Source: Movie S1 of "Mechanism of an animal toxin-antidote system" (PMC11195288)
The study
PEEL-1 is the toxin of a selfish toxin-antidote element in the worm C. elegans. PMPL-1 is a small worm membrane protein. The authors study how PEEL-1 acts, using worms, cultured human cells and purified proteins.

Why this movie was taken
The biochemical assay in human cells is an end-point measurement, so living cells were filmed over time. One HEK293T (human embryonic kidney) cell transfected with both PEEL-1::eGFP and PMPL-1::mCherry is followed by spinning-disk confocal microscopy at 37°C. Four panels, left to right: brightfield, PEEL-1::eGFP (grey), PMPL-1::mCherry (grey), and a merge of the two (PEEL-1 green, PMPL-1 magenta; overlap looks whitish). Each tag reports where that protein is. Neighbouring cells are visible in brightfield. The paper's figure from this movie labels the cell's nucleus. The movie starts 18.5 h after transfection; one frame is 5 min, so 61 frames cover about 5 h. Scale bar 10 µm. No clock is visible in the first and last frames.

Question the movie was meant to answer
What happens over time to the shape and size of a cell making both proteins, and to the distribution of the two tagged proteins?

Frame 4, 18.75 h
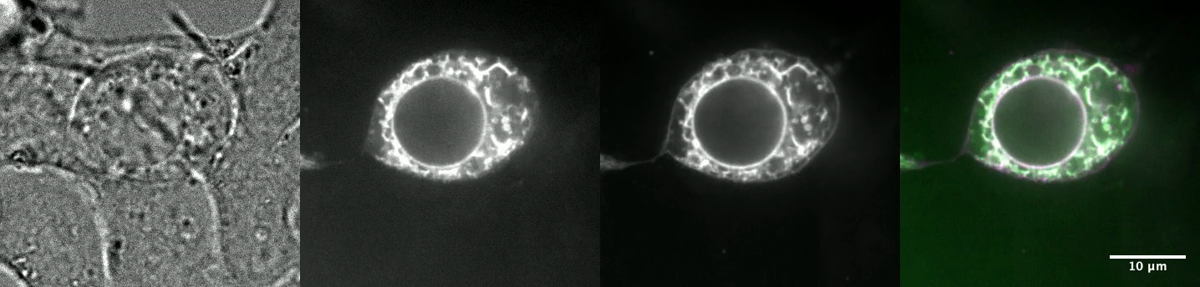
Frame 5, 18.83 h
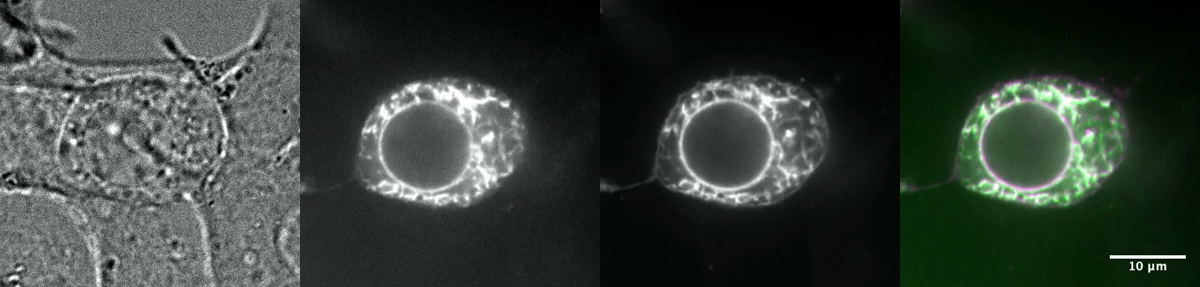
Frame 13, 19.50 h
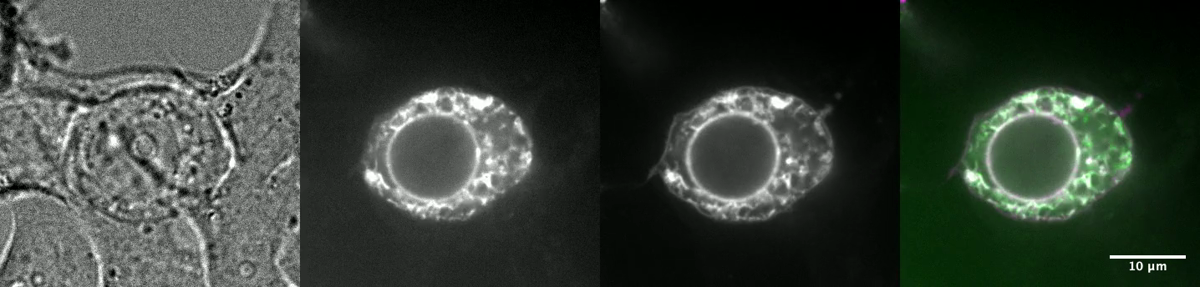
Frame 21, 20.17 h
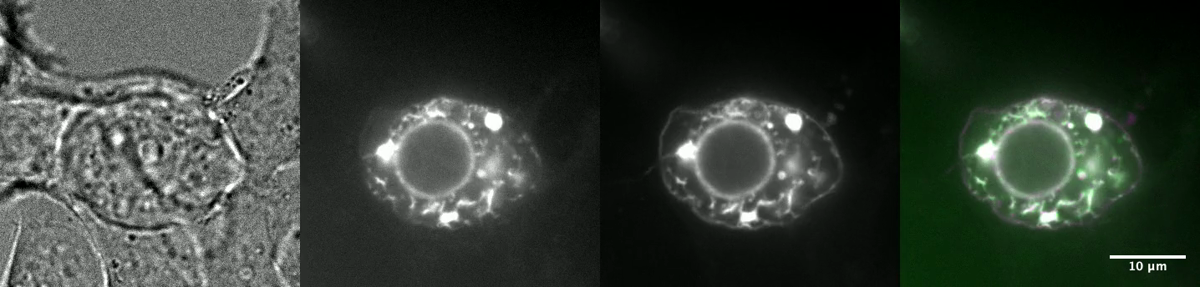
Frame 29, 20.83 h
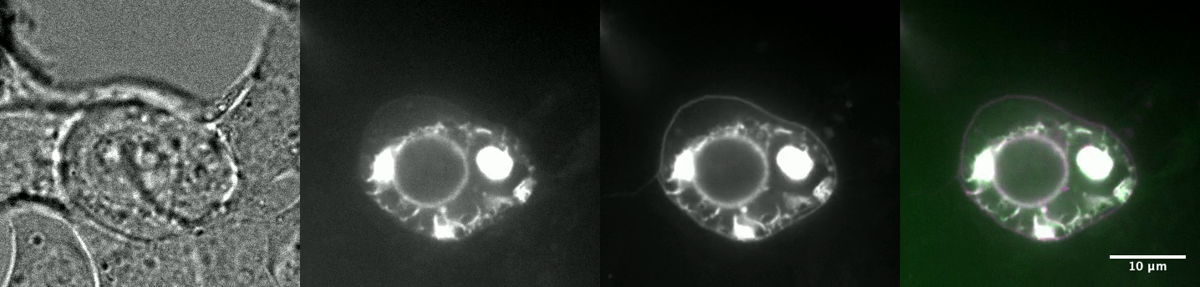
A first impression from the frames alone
Nuclear section drops abruptly as the first large bleb appears and the ER condenses. Seen: the nuclear section falls from about 12 to 10 µm across between 19.92 and 20.17 h, about half of it in one 5-min step. It never returns to its earlier size. In that step the first large bleb appears, and the ER goes from a net with dense patches to compact masses with sparse strands. The body section outside the bleb does not change. A 12-to-10 µm drop would be about 30% of cross-section area, or about 40% of volume if the nucleus were a sphere that really shrank. Inference: the cell may cross a threshold (ion imbalance, cortical contraction or ATP/Ca2+ change) that alters cytoplasm, nucleus and cortex together. Nuclear volume is known to follow the colloid-osmotic balance between nucleus and cytoplasm. The main alternative is that the nucleus was displaced or the plane slipped off its equator, because the rim also becomes softer.

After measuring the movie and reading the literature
Poisoned cell's nucleus looks smaller as blebbing builds
In one human cell making a worm toxin and its partner protein, the imaged slice of the nucleus narrows by about a fifth within 25 minutes while the cell body keeps its size and surface blebs grow; real shrinkage is likely but not proven from one focal plane.

A cell filling with a leaky cation channel should swell, and the authors report early swelling of the nucleus. In this one cell the nuclear section then falls. It averages 11.3 µm until 19.9 h and 9.2 µm from 20.2 h, with no overlap. The fall starts after frame 16 (11.65 µm) and reaches 9.07 µm at frame 21, about half of it in one 5-minute step. The section of the ER-containing body does not change.

Whether the nucleus really shrank cannot be settled here: there is no z-stack or volume dye. One test favours shrinkage. The brightfield nuclear outline contracts to 0.86 of its size, the fluorescent rim to 0.82, and windows without a change give 1.03 and 0.99. The neighbour shows no focus jump, though the nucleus alone could have moved. Other measurements do not help or go against it. A slip simulation matched to the data gives the same rim width as seen, so rim sharpness excludes nothing; the rim also dims by about 20%, which simple shrinkage does not predict. Later swings of about 1 µm, with softer rims at smaller sizes, look like bobbing. I put real shrinkage at about 60%, slip at about 30%.

The reported coincidence is weaker than stated. Blebs are already present in frames 14-16, when the nucleus is largest. ER patches begin before the step, and clumping grows mostly after it. A single threshold is not shown.

The paper's figures give context. Fig. 3C shows this nucleus at about 8 µm at 16 h and 11.4 µm at 18.5 h, so the fall may complete a swell-and-deflate cycle, if the blurred 16 h image is near the equator. In Fig. S7 the nucleus is smaller later in 2 of 2 cells, and in 1 of 2 partly before marked membrane failure. The text passages I read mention only swelling. Figs. 2 and S12 add no nuclear time course.

The cause is untested. An osmotic one is plausible: nuclear size follows colloid-osmotic balance, and osmotic shock gives reversible nuclear swelling with ER break-up before rupture, the nearest known result. TRPM4 poisoning shows swelling and blebbing only. What is left as new is a later, possibly pre-lytic fall in nuclear section in one cell. It is a modest lead: a new case of a known kind if stacks confirm it.

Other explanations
1. Nucleus moved in z or plane slipped off its equator, about 2-3 µm (about 30%). For: rim dims by 20%; the matched simulation reproduces the rim width; later 1 µm swings both ways, with smaller sections having wider rims (rho -0.41 red, -0.40 green), look like bobbing. Against: brightfield outline contracts too; body hull constant; the thin-section simulation predicts contrast unchanged or higher (0.92-1.21), not 0.8.

2. Nucleus becomes taller and narrower at constant volume (about 15%, within 'really smaller in plane'). For: the cell later rounds. Against: no rounding of the body at frames 18-21. Height unmeasured; not excluded.

3. Whole-cell regulatory volume decrease, nucleus following (about 15% as cause). For: nuclear recovery during it is known. Against: body section does not fall and blebs grow.

4. Ca2+ rise, ATP loss or cortical contraction (about 15% as cause). For: ER clumping and blebs. Against: bleb retraction continues for about 3 h. No sensor; untested.

5. Pyknosis after membrane failure, as in Fig. S7 (below 5%). Against: blebs keep forming and retracting.

6. Scaling, saturation, repeated frames (below 3%). Against: ordinary interframe differences at 18-21, both channels agree.

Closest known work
Nearest outside the source: PMC11661296 (opened). Hypo-osmotic shock swells nuclei and vesiculates the ER, partly reversibly and before rupture, followed by regulatory volume decrease. Left as new: a later fall in nuclear section during cation-channel toxicity, in 1 cell, cause untested.

- PMC11195288 (source, opened) and PMC12136403 (published version, opened): same cell; swelling and blobs reported, the fall visible in Fig. 3C but not described.
- PMC11322923 (opened): TRPM4 poisoning gives cell and nuclear swelling plus blebbing in 5-30 min. Same class of insult; nuclear increase only.
- PMC9410708 (opened): colloid-osmotic control of nuclear size in yeast; cites cytoplasmic crowding agents shrinking the nucleus. Principle only.
- PMC12356907 (opened): pressure balance sets the nuclear/cytoplasmic density ratio. Principle only.
- PMC10329692 (abstract only): reversible blebbing with nuclear condensation after ethanol in neuronal cells. Different insult.

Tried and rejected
- Rim-sharpness test for slip: the first simulation used a rim narrower (0.4-0.5 µm) than the observed 0.77 µm and seemed to exclude slip. Matched to the data it does not; withdrawn. My earlier 'contrast falls about 10%' was peak height; true contrast falls 16-21%.
- Bright dot and ring in brightfield as rulers: both wander (dot 2.7-3.9 µm from centre); undecided. The dark rod runs beyond the smaller section afterwards, so it is either outside the nucleus or a hint that the section is off-equator.
- Whole-cell threshold outline includes haze; only the ER hull is used.
- Gini index detects little of the visible ER clumping.
- Brightfield ring after frame 27 does not follow the rim (rho 0.30 and -0.12), so it cannot test the later jumps.
- Ring amplitude against a centre displaced 2 µm: 18.1 against a 95% limit of 18.3; not significant. The evidence is the tracking and the stretch test.
- A check returned no output.

